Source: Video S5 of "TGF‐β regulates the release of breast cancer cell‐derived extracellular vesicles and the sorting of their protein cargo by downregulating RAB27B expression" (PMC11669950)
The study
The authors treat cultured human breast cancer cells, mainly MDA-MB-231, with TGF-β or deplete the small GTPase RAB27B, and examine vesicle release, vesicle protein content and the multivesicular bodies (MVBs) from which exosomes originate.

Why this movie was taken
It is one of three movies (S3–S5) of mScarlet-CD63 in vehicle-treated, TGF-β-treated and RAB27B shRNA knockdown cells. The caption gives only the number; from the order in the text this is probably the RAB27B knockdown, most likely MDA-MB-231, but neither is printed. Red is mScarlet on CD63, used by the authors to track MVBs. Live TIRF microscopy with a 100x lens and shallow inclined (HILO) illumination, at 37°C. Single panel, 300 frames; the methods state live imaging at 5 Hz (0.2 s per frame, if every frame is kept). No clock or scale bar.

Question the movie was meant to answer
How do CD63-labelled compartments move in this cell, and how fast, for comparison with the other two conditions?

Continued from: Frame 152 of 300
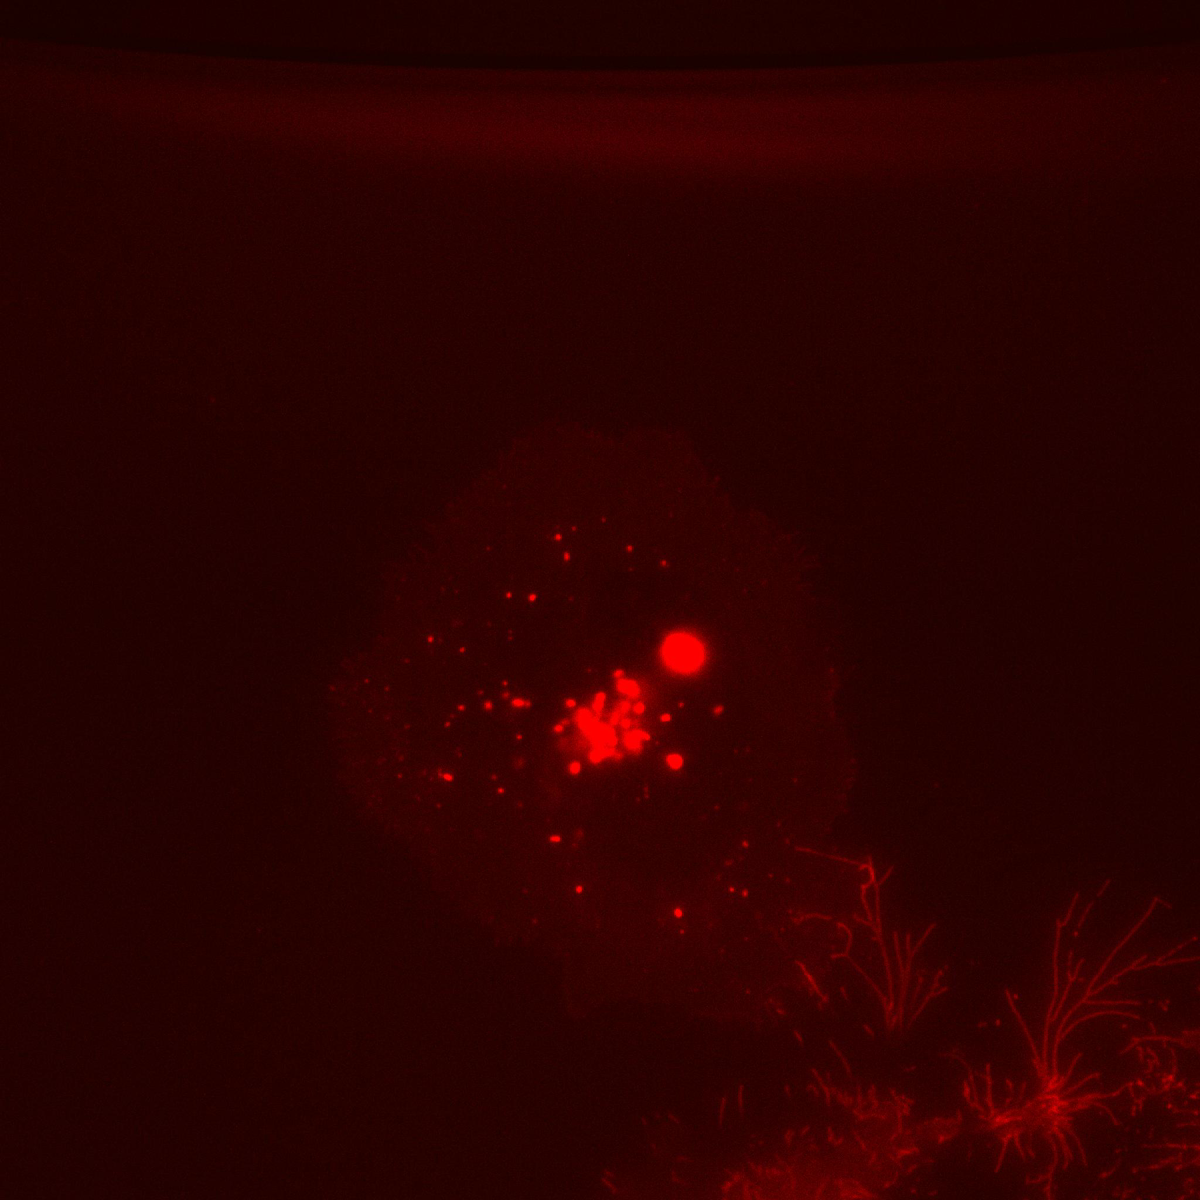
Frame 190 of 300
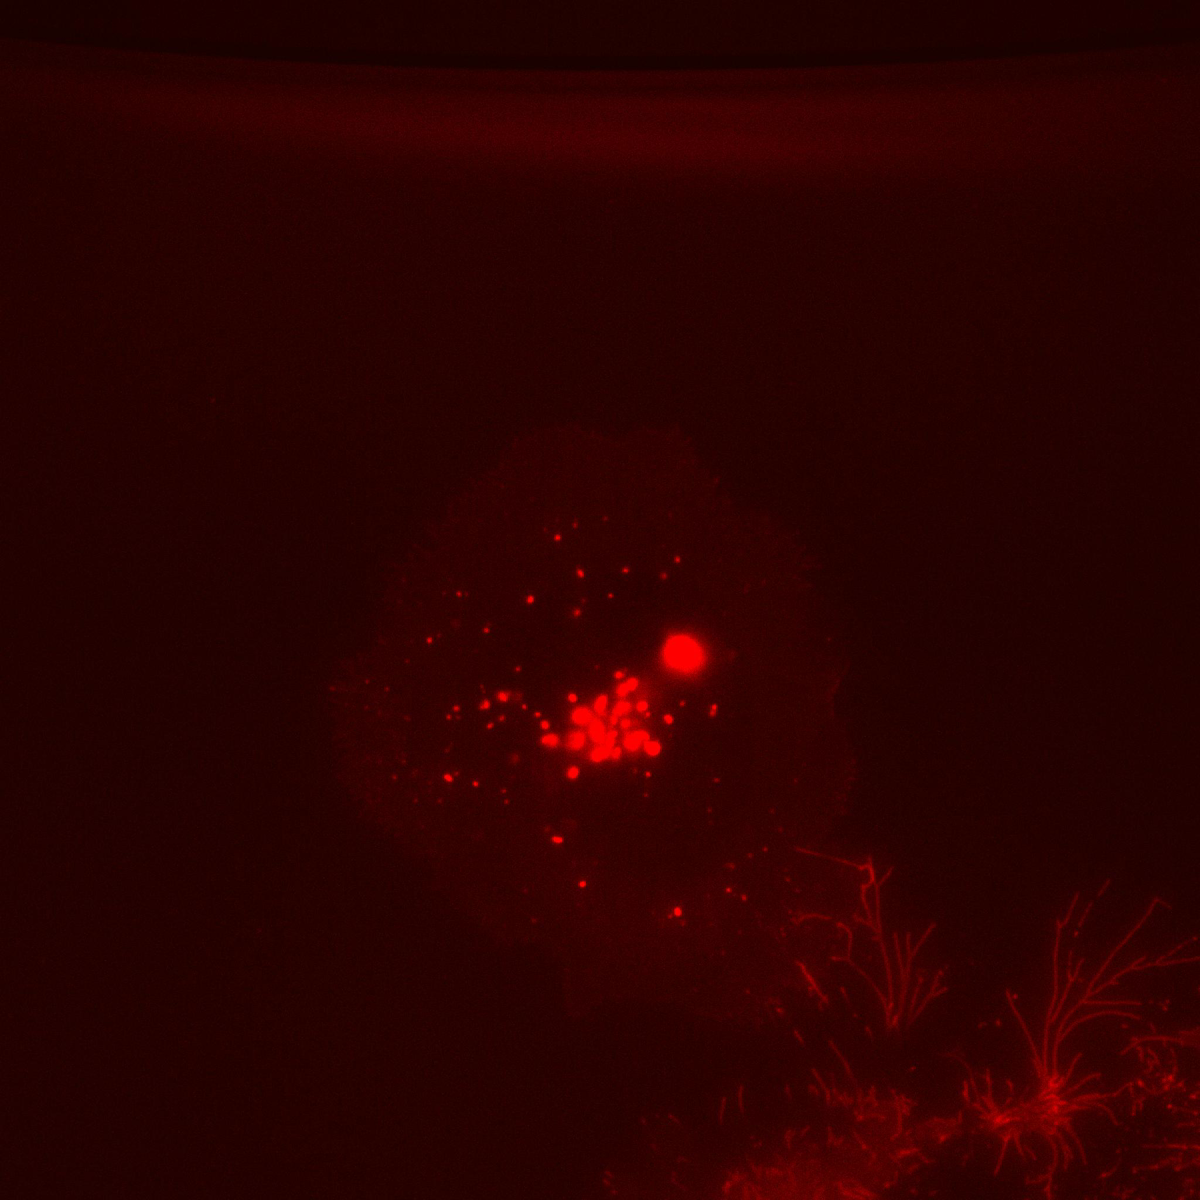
The cell now draws a large CD63 compartment into its central cluster while another emerges on the opposite side, so the cluster exchanges members rather than holding a fixed set. Over about 7.6 s, the large compartment barely creeps for nearly 4 s, covers most of the gap in the next 1.2 s, and then sits against the cluster. This pause-then-pull is probably dynein-driven, but the compartment keeps its outline, so contact is shown and fusion is not. Beneath it, a small punctum sharpens out of haze and runs inward by more than one giant-body diameter in steps, stopping short of the cluster. On the puncta-rich flank, haze at the cluster's edge brightens about midway, then sharpens into a separate compartment slightly farther out, probably an organelle entering the focal layer. The cluster also resolves into more discrete bodies, through loosening or slightly better focus.

Toward the far margin beyond the giant body, some puncta step inward while another appears to move outward, so traffic remains bidirectional. The far-out compartment stays put while its small companion shifts around it, which fits tethering. No fusion-like burst is visible.

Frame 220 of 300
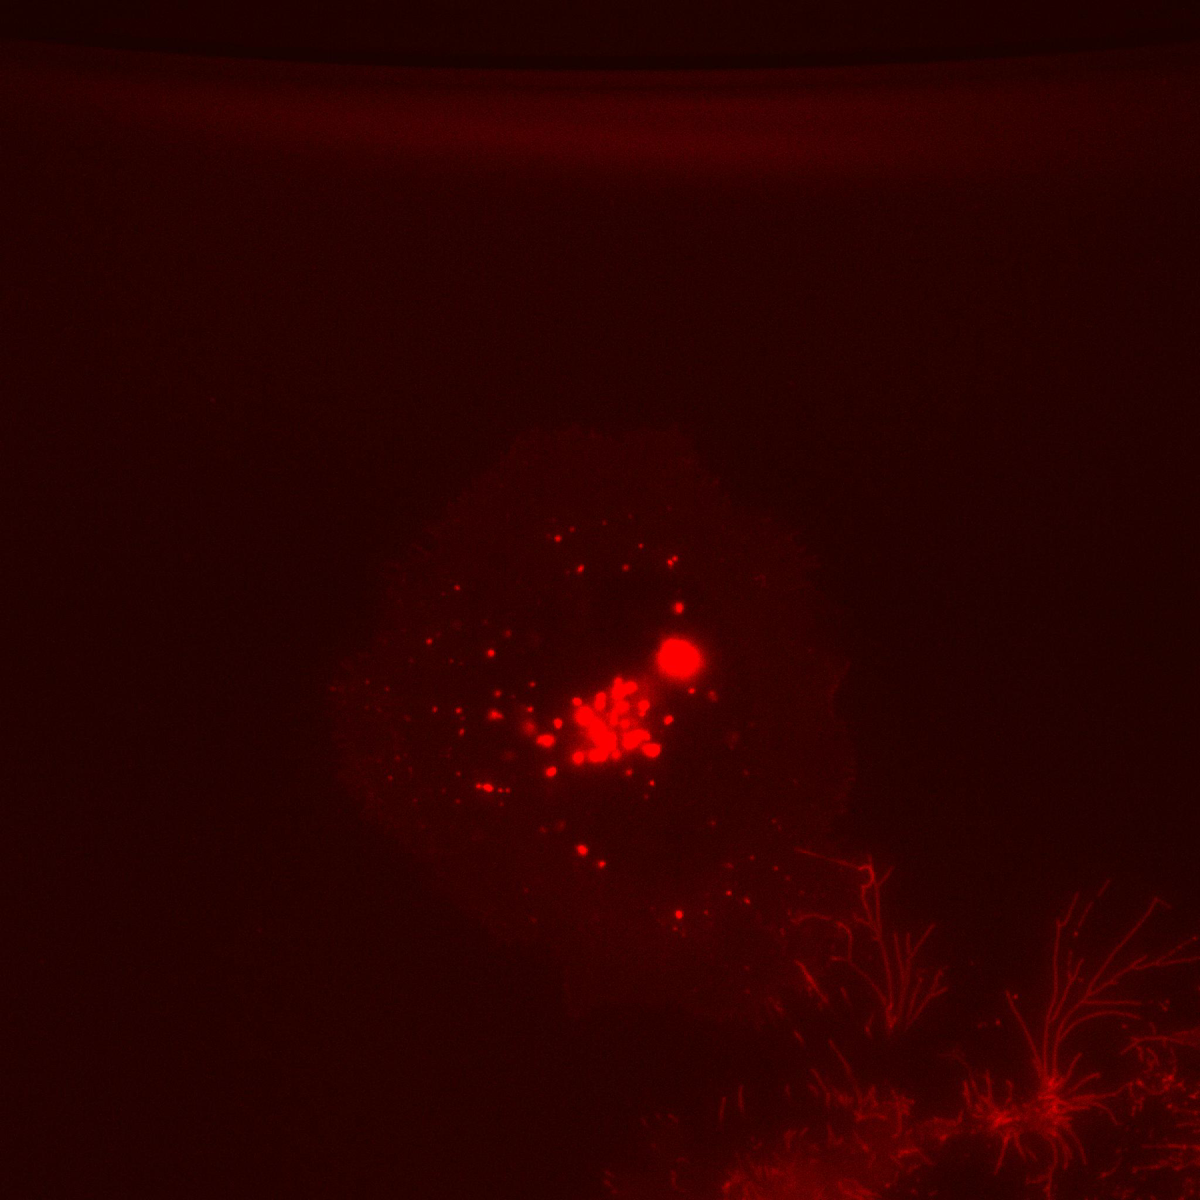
The cell continues its stop-and-go CD63 traffic, and one flank compartment returns to where it had started. After resting at its outer position for some 9 s, the bright compartment that had earlier moved toward the margin travels back inward, mostly between about 1.4 and 4.4 s of this roughly 6 s interval. It finishes in a row of small puncta, very close to its old resting place. It probably reuses a microtubule track shared with these puncta, although a CD63-bearing tubule could look similar to the row. Below the cluster, a larger compartment moves sideways early, slows and rests; its smaller neighbour waits about 4 s, then steps toward it, ending close by but distinct.

The cluster's lower edge gains one compartment by contact while another, absent at first, appears as haze just outside it and sharpens within about 0.4 s, so its membership keeps changing. In the last second a bright compartment appears just beyond the giant body's outer side, first as haze for a single frame and then sharp. That sequence favours arrival from another focal depth; budding was not seen. The giant body itself creeps slightly toward the cluster, so it is slow rather than fixed. No fusion-like burst is visible.

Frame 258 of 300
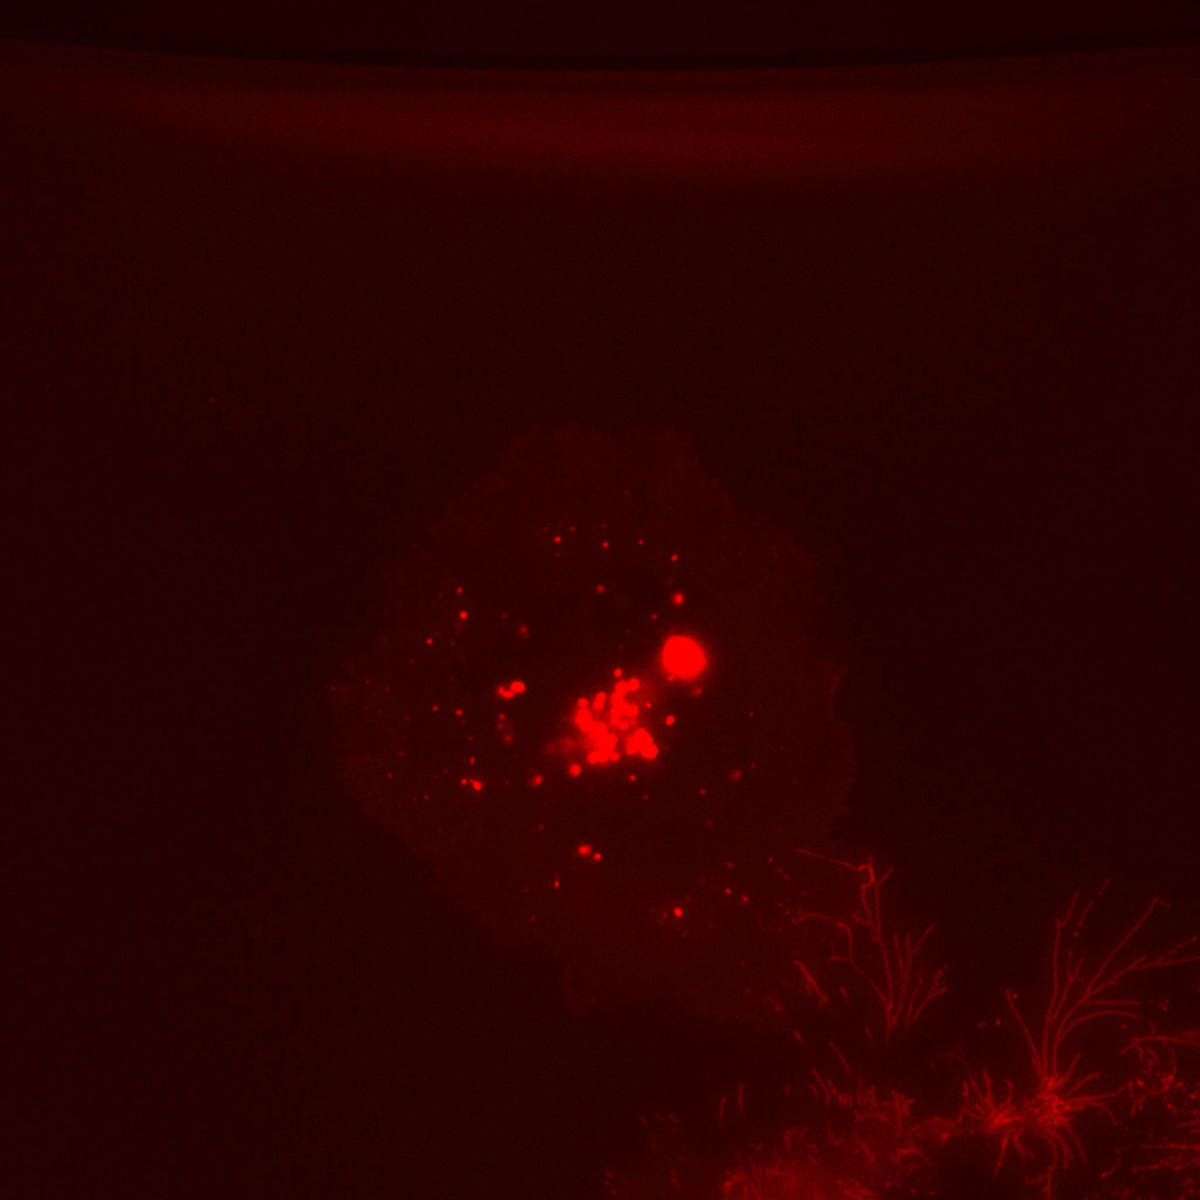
The cell's flank traffic reorganises while two CD63 compartments turn back on their own paths. Over about 7.6 s, the bright compartment beside the giant body slides along its edge for roughly 2 s, stays there for nearly 4 s, then returns in the last 1.8 s and ends slightly farther out. It never merges. Below the cluster, the punctum that had earlier run inward heads back outward by about one giant-body diameter in under 3 s, then blurs. Such reversals by single organelles suggest opposing motors or switching between tracks. On the puncta-rich flank, another compartment makes its main outward run between about 1 and 2 s, then rests.

The haze beside the cluster sharpens within about 0.4 s as a compartment slightly farther out, then works along the flank, leaving one neighbour and closing on another to end as a pair, probably by tethering or overlap. A bright neighbour at the cluster's edge later turns to lingering haze, which favours leaving focus over fusion. The earlier row breaks up, favouring separate organelles over a CD63-bearing tubule. The giant body's small retreat from the cluster suggests jostling rather than directed transport. No fusion-like burst is visible.

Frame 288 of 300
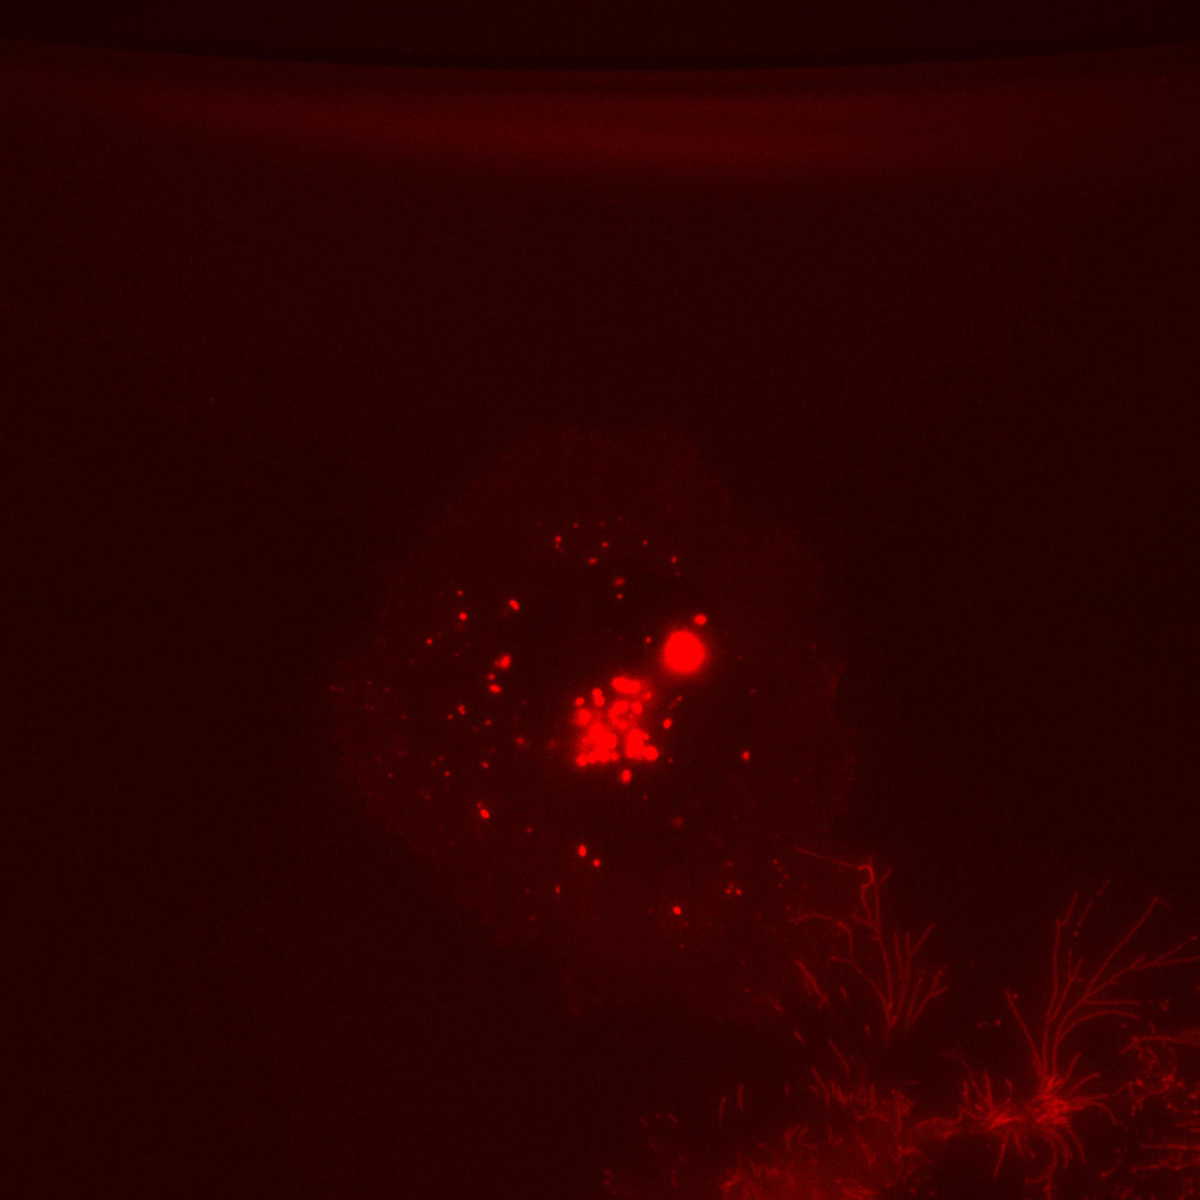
The cell keeps its CD63 organelles exchanging contacts without visibly merging them. Over this roughly 6 s, the bright compartment beside the giant body moves around its edge, mostly between 1 and 2 s, then rests against it with its outline intact. It may be tethered there, but fusion is not shown. The flank pair separates within about 2 s and later moves further apart, so any tether between its members was short-lived. Nearby, a hazy body sharpens as it runs outward for about 3 s, then stops, suggesting a motor run that also changed depth.

Below the cluster, one compartment waits about 3 s before joining its edge, while a neighbour blurs out in the first 2 to 3 s. Another brightens just outside the cluster in the last seconds, either emerging from it or rising into focus. No fusion-like burst is visible. These tracks show mobility, but this cell alone cannot attribute it to RAB27B loss.

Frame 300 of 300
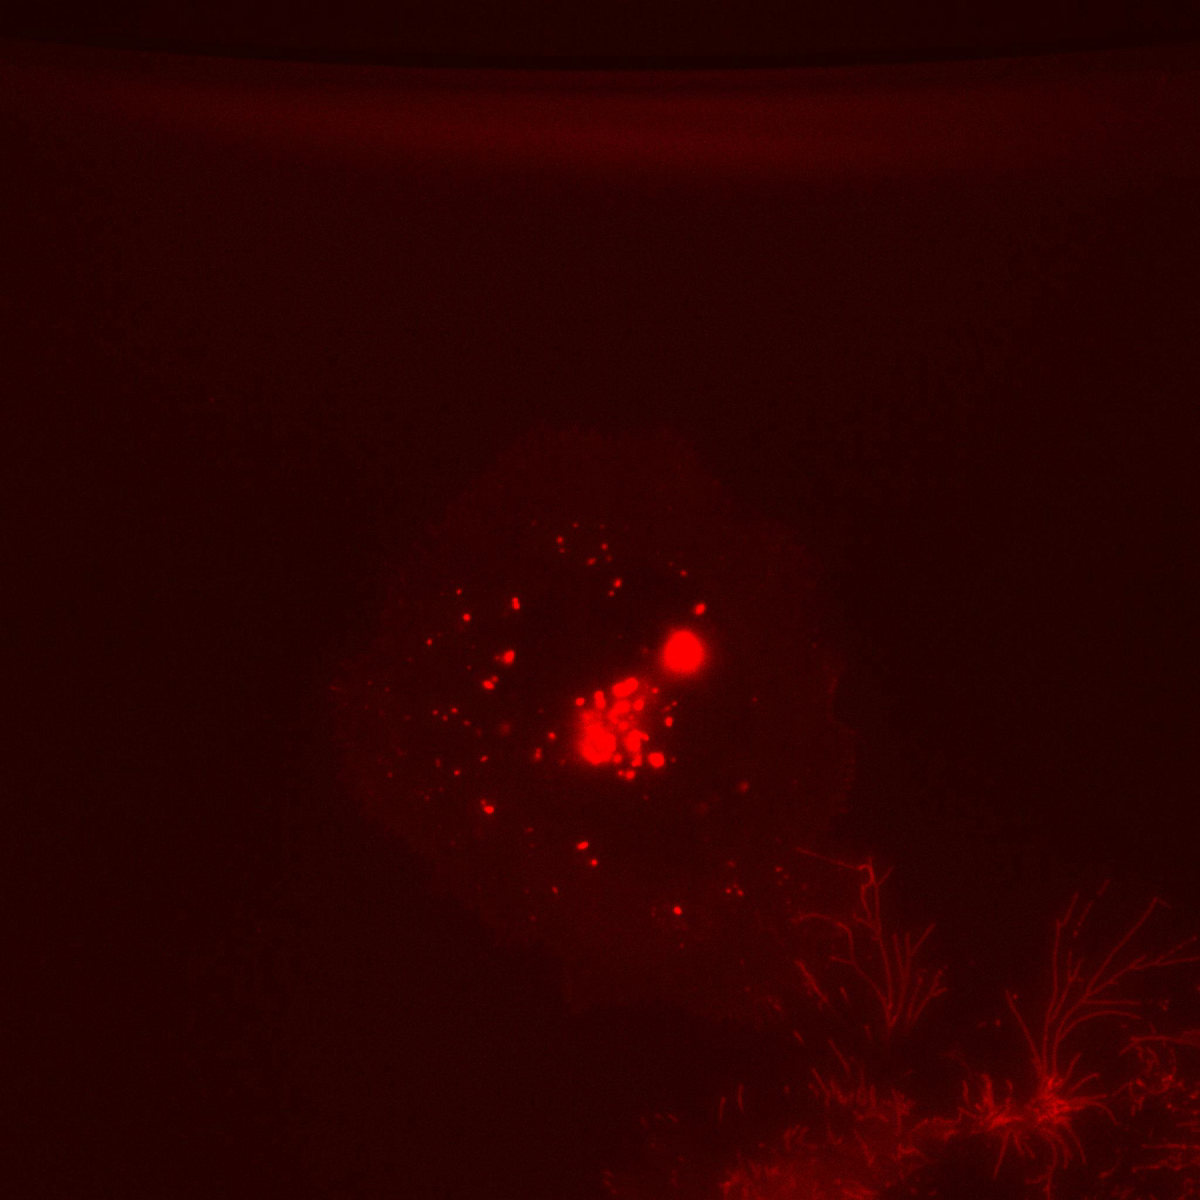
The cell's central CD63 compartments rearrange quickly as the movie ends. Within about 2.4 s, the cluster's puncta-rich side changes from separate lobes into one large rounded body, mostly between 0.8 and 1.6 s, with darker gaps inside it before it brightens further. The speed favours a large endolysosome rising into focus, or compartments packing together, over bulk fusion, though saturation hides their boundaries. The cluster's opposite side loosens, so this is not uniform contraction.

Two hazy compartments on the flank sharpen, while a punctum on the other side of the cell shifts and blurs, again arguing for independent changes in depth. The compartment beside the giant body moves slightly outward, so the contact noted earlier did not last.

Across about a minute, the cell shows stop-and-go, bidirectional traffic and short-lived contacts around a persistent cluster, with no evident fusion burst. Whether RAB27B loss alters these speeds requires calibrated tracks from all three conditions.

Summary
The cell keeps its CD63-bearing late endosomes, MVBs and lysosomes around a central cluster and redistributes them individually, probably through dynein and kinesin pulling along microtubules, with pauses from tethering or crowding. At 5 Hz the movie spans about 60 s. Traffic runs both ways from the first seconds: one punctum crosses about one giant-body diameter inward in some 2 s, while a small compartment leaves the cluster and travels more than two diameters outward over about 15 s. From about 11 to 15 s one compartment blurs and returns nearly intact. Several compartments reverse: one on the flank goes out and back by about one giant-body diameter between about 16 and 30 s; another moves out between about 25 and 30 s, waits some 9 s and returns by about 42 s to its old resting place; a third, beside the giant body, turns back near 44–51 s. Between 30 and 38 s, a large compartment waits, then is drawn against the cluster mostly within 1.2 s. In the last 2.4 s, one side of the cluster becomes a large rounded body, probably by a depth change or packing. The cluster and giant body persist. Contacts are frequent, but no clear fusion, fission or exosome-releasing burst appears. That absence is weak evidence: mScarlet still fluoresces in an acidic MVB lumen (PMC7190671), so release need not brighten it as it does CD63-pHluorin (PMC5839777).

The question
The movie answers partly. The cell's CD63 compartments move independently, in both directions, in short runs separated by pauses, sometimes reversing, and also change depth. Frames 1–19, 116–152, 152–190, 190–220 and 220–258 show this best; frames 54–78 show the vertical exchange. Most compartments stay local, small or medium ones make the longest runs, and the giant body only jostles. The fastest runs cover roughly two-thirds to three-quarters of a giant-body diameter per second. Speed in µm/s cannot be given without a scale bar, and crossings and focus loss break tracks.

Tracked the same way, compartments here are more mobile than in the two companion movies: about 16% of two-second steps exceed roughly a tenth of a giant-body diameter per second, against 1% in S3 and 2% in S4. This assumes equal frame rate and magnification, and the other cells carry larger, more packed compartments. Those cells also show central clusters and very large bodies, so neither feature marks the knockdown. With one field per movie and inferred conditions, the difference cannot be assigned to RAB27B loss; that needs calibrated tracks from many cells in all three conditions.

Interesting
Some peripheral puncta barely move: two bright ones near the outer edge of the puncta field stay within a small fraction of a giant-body diameter for the whole minute, one of them creeping slowly. They may be docked organelles, or vesicles stuck beneath the cell. I am confident of the near-immobility but not of its cause. CD63-pHluorin, surface quenching and microtubule depolymerisation could separate these, with dwell times compared with and without RAB27B.

The flank compartment that returns to its old resting place suggests a tethering site or a reused track. Microtubule labelling and repeated examples would test it; one return could be coincidence.

The giant compartment persists for a minute while neighbours touch it without visibly merging. It could be a swollen, fusion-poor endolysosome or a packed group. Confidence is low because of saturation. Lower exposure, z-stacks, LAMP1 and acidity probes, and correlative electron microscopy would help.

The neighbouring threads carry CD63, and a gap in one fills gradually over about the first 30 s, after which the thread shifts slightly. They could be retraction fibres carrying CD63 or leaving vesicles behind, though the change may be settling into focus. Confidence that the gap fills is high, in its cause low; longer imaging with membrane and actin markers would test it.

